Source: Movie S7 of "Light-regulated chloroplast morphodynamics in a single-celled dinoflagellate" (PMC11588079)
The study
The authors image living cells of the nonmotile, crescent-shaped marine dinoflagellate Pyrocystis lunula, about 100 µm long with a thick cell wall, expose them to different light conditions, and measure the shape and movement of their chloroplasts.

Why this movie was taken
It belongs to the network analysis of one cell given blue light (470 ± 50 nm, 0.6 mW/cm²) over the whole cell. No stain is used: the signal is chlorophyll autofluorescence (excited at 640 nm, collected at 680-740 nm), so colour (dark purple to pale yellow) shows signal intensity, not different markers. Spinning-disk z-stacks took about 11-20 s each. The caption says dots are nodes (junctions) of the skeletonized network, tracked over time; no dots are visible in the first and last frames. Single panel. Scale bar 25, unit not printed, probably µm. No clock is printed. It may be a 3D rendering whose viewpoint changes, so movie frames may not map evenly onto real time; this is unsure.

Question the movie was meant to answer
Do the chloroplast network and its junctions move during blue light and, if so, where, in which direction and how fast?

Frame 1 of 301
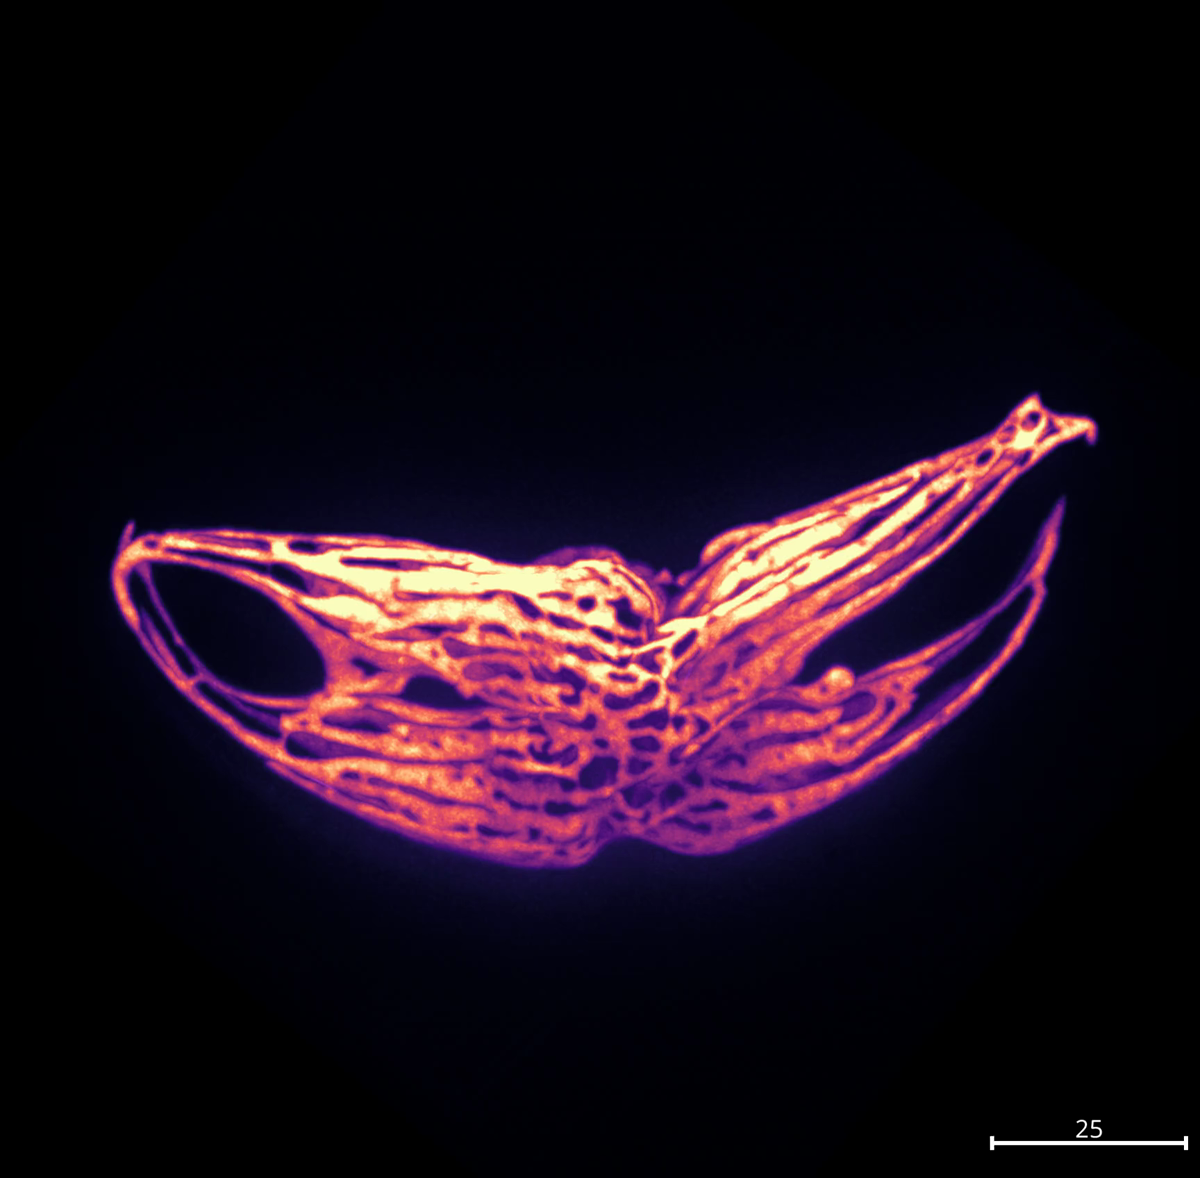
The chloroplast of this *Pyrocystis lunula* cell is spread out as a connected network reaching almost to both horns of the crescent, a layout that exposes much of its pigment to light. Chlorophyll autofluorescence reports only the plastid, so the rigid wall, nucleus and cytoskeleton go unseen, and the large dark spaces toward the horns are probably vacuole crossed or bordered by thin cytoplasm. In the arms, plastid material forms long, roughly parallel strands and sheets, while near the cell centre it becomes a mesh of short links around small gaps. That suggests longitudinal tracks or tension in the arms, but no cytoskeleton is labelled here. Brighter areas probably hold more overlapping plastid, not necessarily more active chlorophyll.

Because this cell cannot swim and its wall is stiff, it must adjust light capture by rearranging its interior. In earlier work on this species, chloroplasts spread out by day and withdrew toward the centre at night or under strong light, which limits photodamage; motor-driven transport along the cytoskeleton is a likely mechanism. The experiment asks whether whole-cell blue light triggers such movement, using junctions as landmarks for its direction and speed. For now the network is extended, with no obvious collapse toward the centre; one frame cannot show whether it is already moving.

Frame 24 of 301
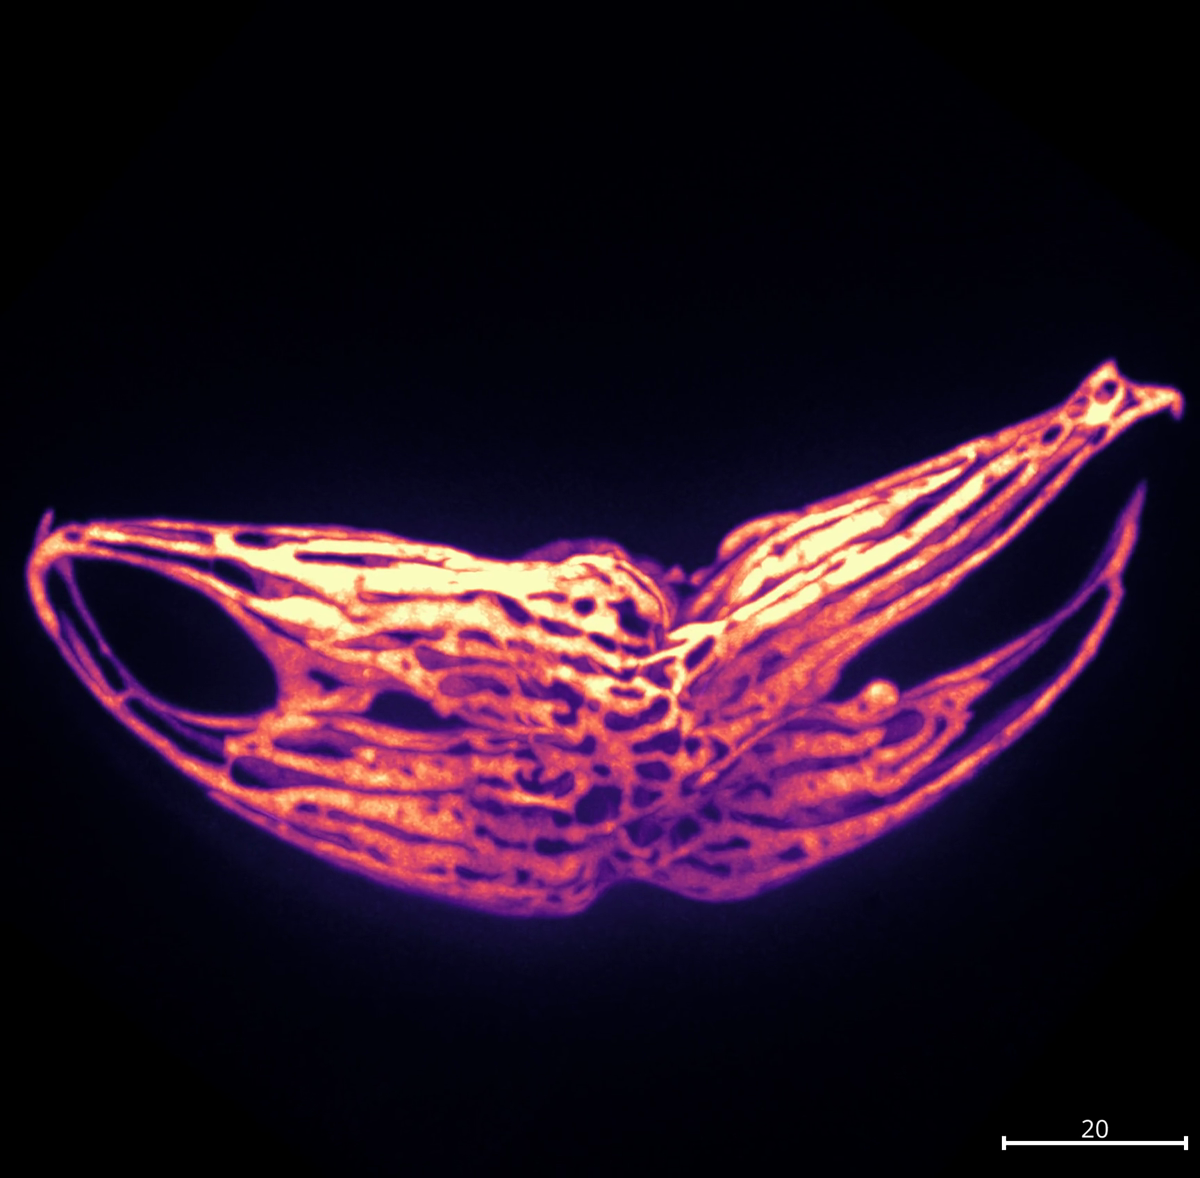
The chloroplast network has not visibly moved or rearranged. The plastid spans about 126 scale units horn to horn in both frames, so its apparent growth is camera zoom, not spreading into the horns. Its architecture is also unchanged: the rounded plastid lobe beside the vacuole-like space, the thin bridges along the arms and the small gaps in the central mesh keep the same neighbours and proportions, with no strand clearly breaking, fusing or withdrawing toward the centre.

This stillness does not show that the cell ignores blue light. With stacks taking roughly 11-20 s each, a plastid hauled by motors or by a contracting cytoskeleton should shift at least slightly over several time points, so such a close match probably means the camera is zooming on one stack or a few closely spaced ones. The extended network is therefore best treated as the starting state for judging any later retraction.

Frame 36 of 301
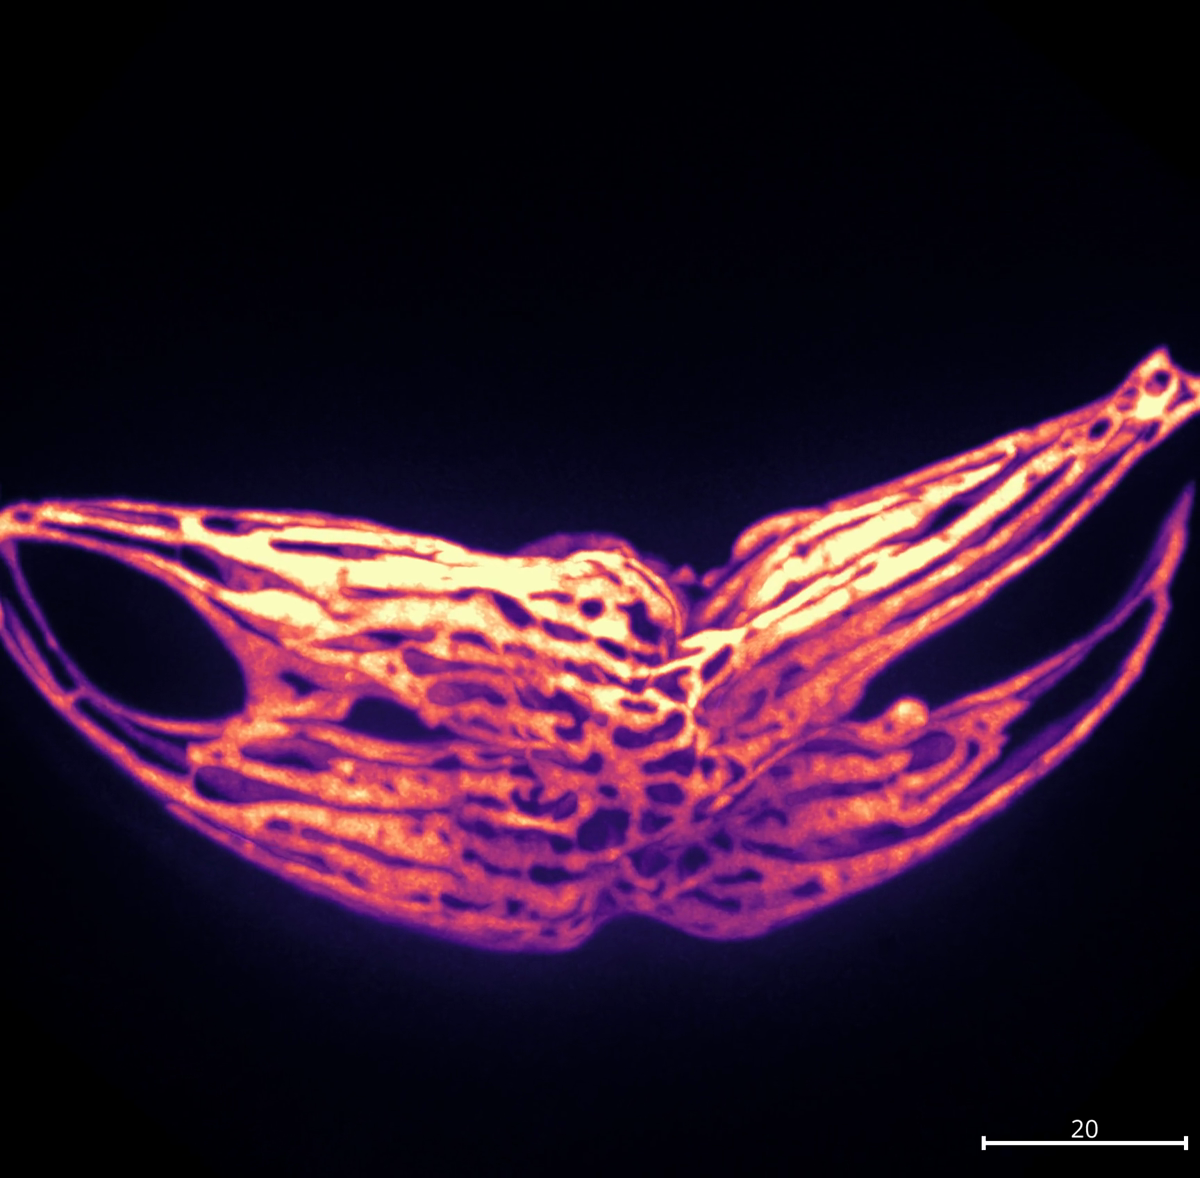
The chloroplast network is still holding its extended state, with no detectable retraction, spreading or remodelling. Its junctions separate in the same proportion along and across the cell, about 10%, close to the scale bar's lengthening, so this is still camera zoom rather than plastid growth or transport. Movement toward the cell centre would instead have shortened the arms relative to the central mesh.

The most exposed strands are informative. In one arm, a slender strand that seems to end freely near the horn keeps its fork and tip in place, and the rounded plastid lobe beside the vacuole-like space has neither budded off nor flattened. If tension or motors were pulling inward, such lightly anchored parts would probably shift early. The unchanged fine detail again suggests little or no biological time has passed, so it does not test the blue-light response. The outermost horn tips now leave the view, so later retraction must be judged mainly from inner junctions.

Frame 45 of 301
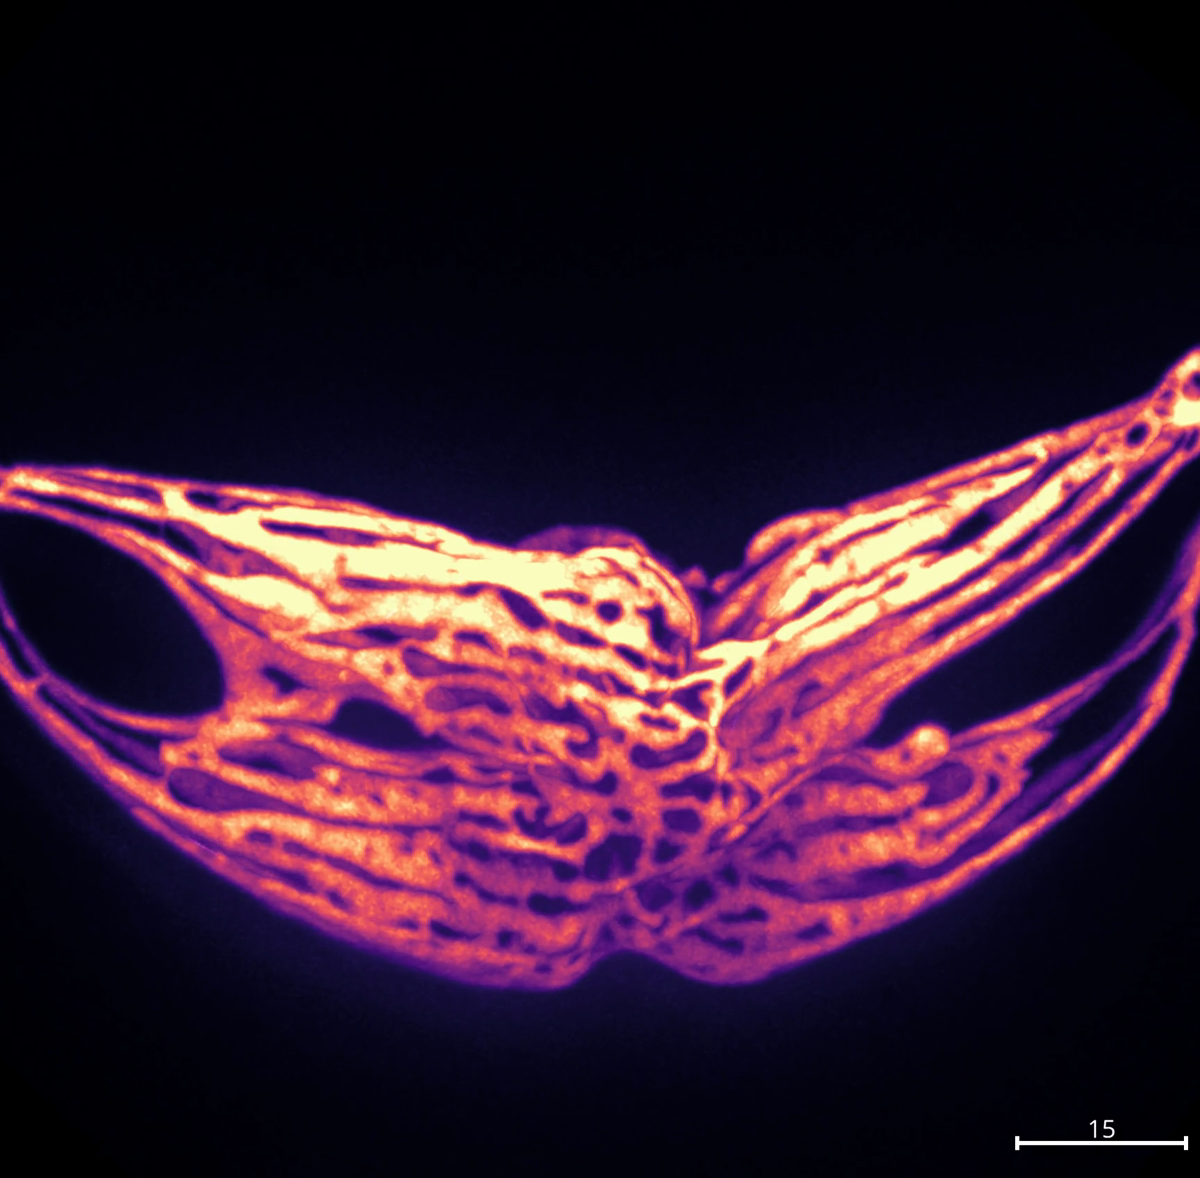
The chloroplast network stays extended and connected, with no convincing retraction. Measured against the scale bar, the plastid is about 5% shorter from horn to horn while its depth across the cell is nearly unchanged. That could pass for early withdrawal, but the shortening runs through both arms and the central mesh, and the outline beside the stiff wall slants with it. Plastid being pulled inward should instead leave the horns and crowd the centre, so a tilting 3D viewpoint is more likely; the earlier explanation of zoom alone now looks incomplete.

The tilt gives a clue to plastid architecture. In the upper arm, dark gaps widen between strongly fluorescing bands, and in the central mesh some links shift relative to their neighbours, as expected if strands lie at different depths. This supports reading the strongest chlorophyll signal as overlapping plastid. Small local movements cannot be excluded, but the rounded lobe and its neighbouring forks persist.

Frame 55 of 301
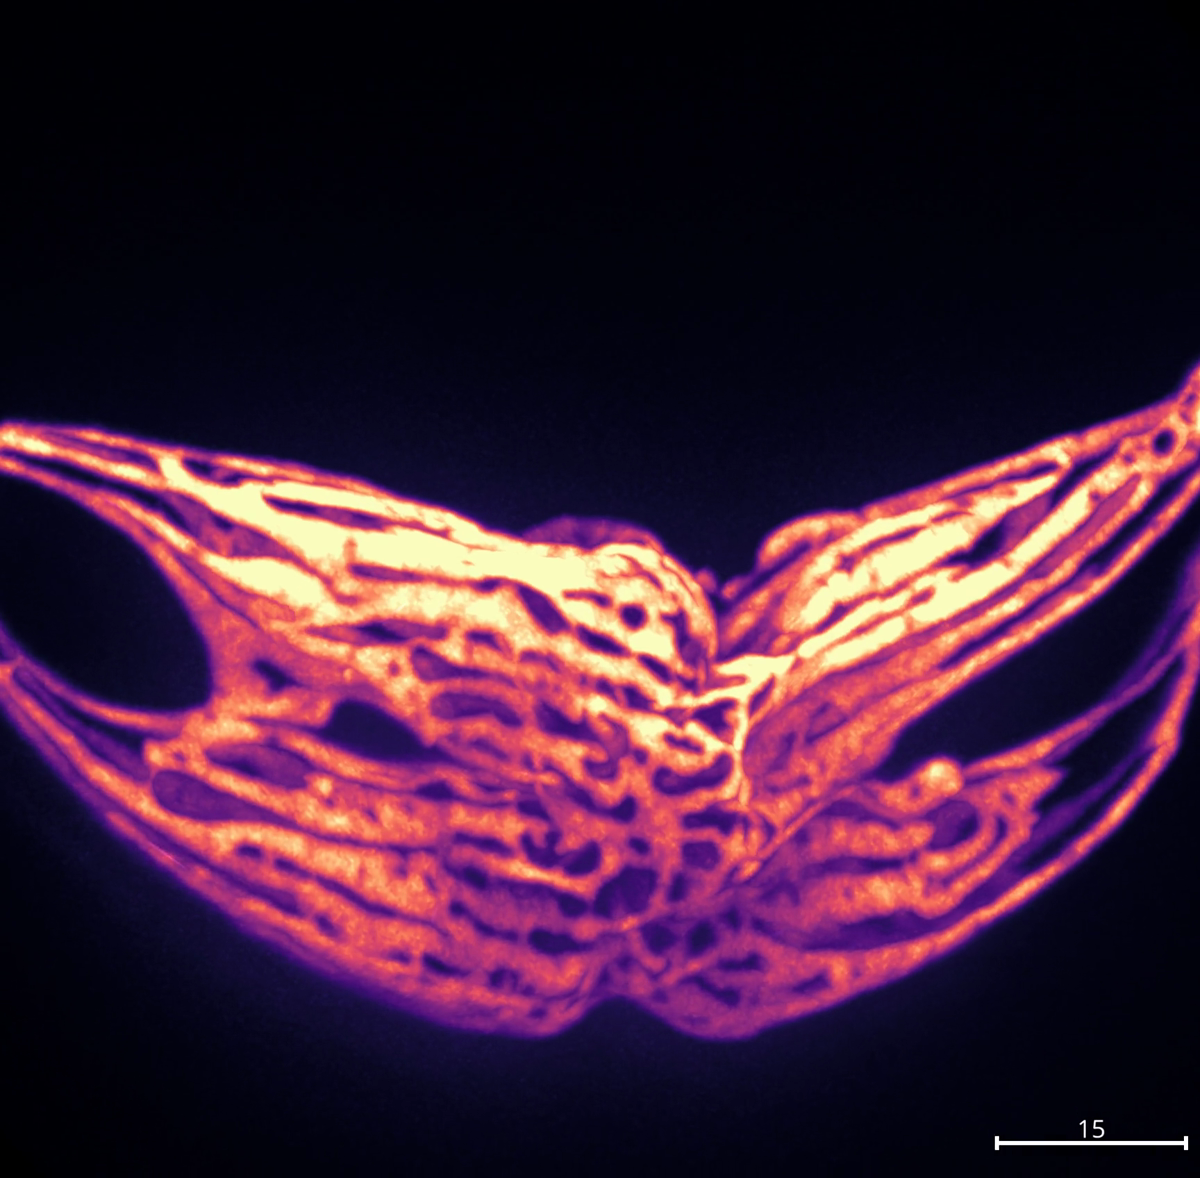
The chloroplast network remains extended, with no retraction that can be separated from the turning 3D viewpoint. Measured against the scale bar, matching forks and lobes in opposite arms lie about 8% closer along the cell's length, while its depth grows no less than the scale bar does. Both arms shorten alike and smoothly, the rounded lobe keeps its attachments, and the central gaps stay open. Plastid gathering inward for photoprotection should instead crowd this mesh and thin the arms unevenly.

The apparent motion does reveal how the plastid is arranged. The strongly fluorescing bands and small ring beside the concave edge slide roughly 2 scale units along the cell relative to the notch on the convex edge, while each keeps its neighbours. They therefore probably lie at different depths, in a network that occupies the cell's volume, perhaps around its vacuole, rather than a flat sheet. Junction speeds would thus need 3D coordinates; slow transport under blue light remains untested here.

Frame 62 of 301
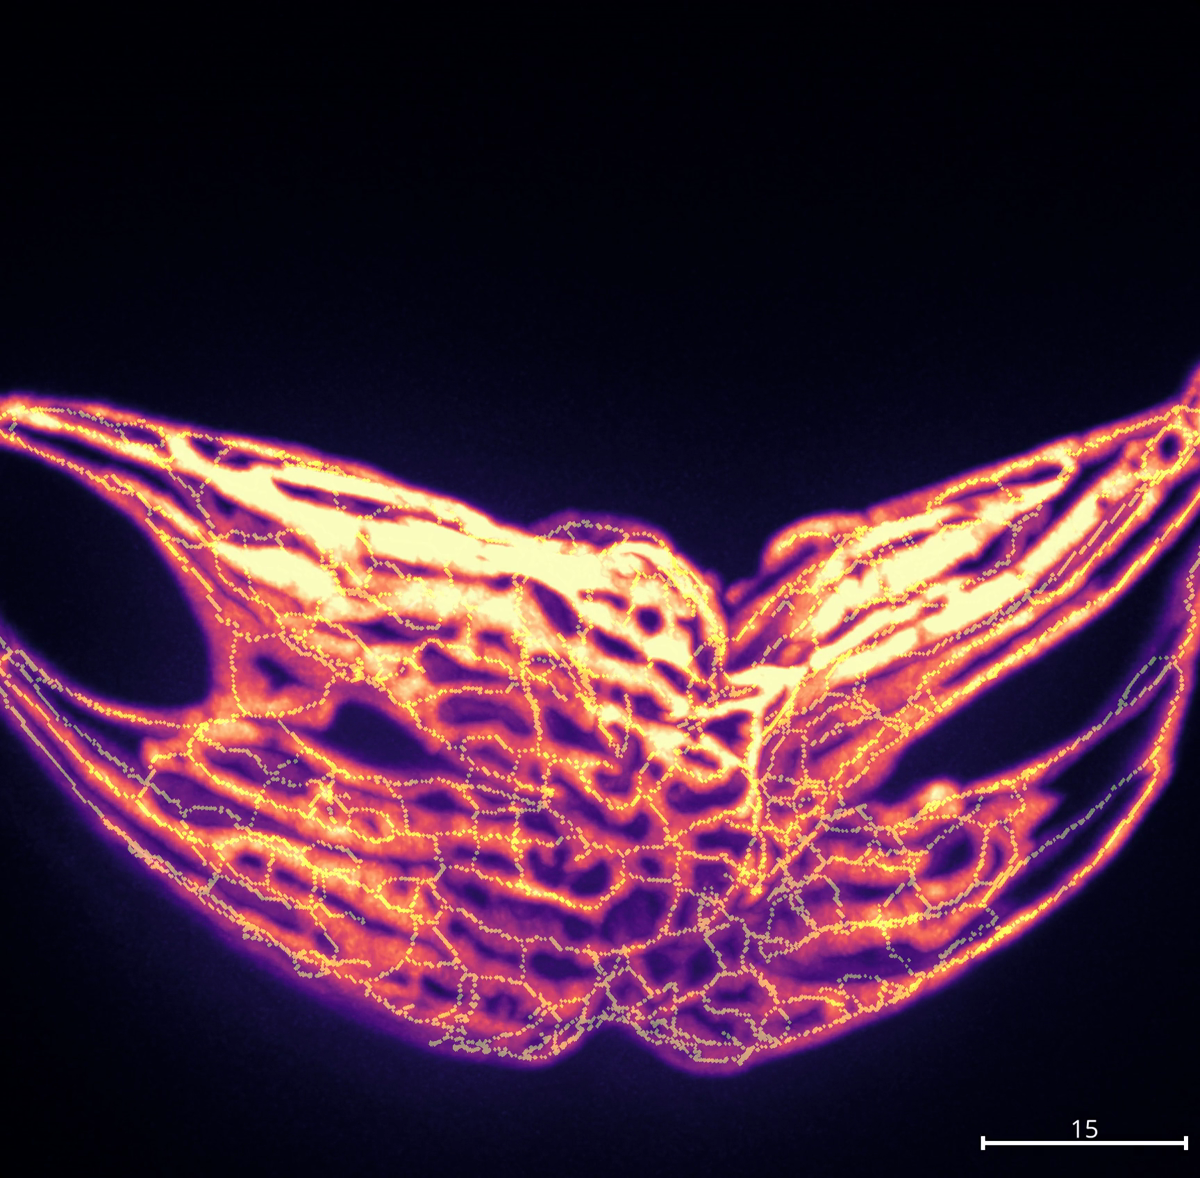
The chloroplast network stays extended and shows no net retraction. Measured against the scale bar, matching forks in opposite arms lie about 7% closer, while the plastid's depth grows with the bar, as before, so the turning viewpoint still explains this better than transport toward the centre.

The newly drawn skeleton brings out how the plastid is organised. Long, nearly parallel paths run along the arms and the convex margin, while the centre forms closed polygons with many junctions, so a pull could be shared among several links there. The dots form continuous chains, so they appear to mark points along strands as well as junctions. Some chains cross plastid sheets or dark gaps, probably because broad sheets are reduced to lines and strands at other depths are projected together; not every chain need be a real tube.

Some dim areas between strands look darker as the skeleton appears, but such a sudden change probably reflects rendering, not chlorophyll quenching. No junction movement is yet demonstrated.

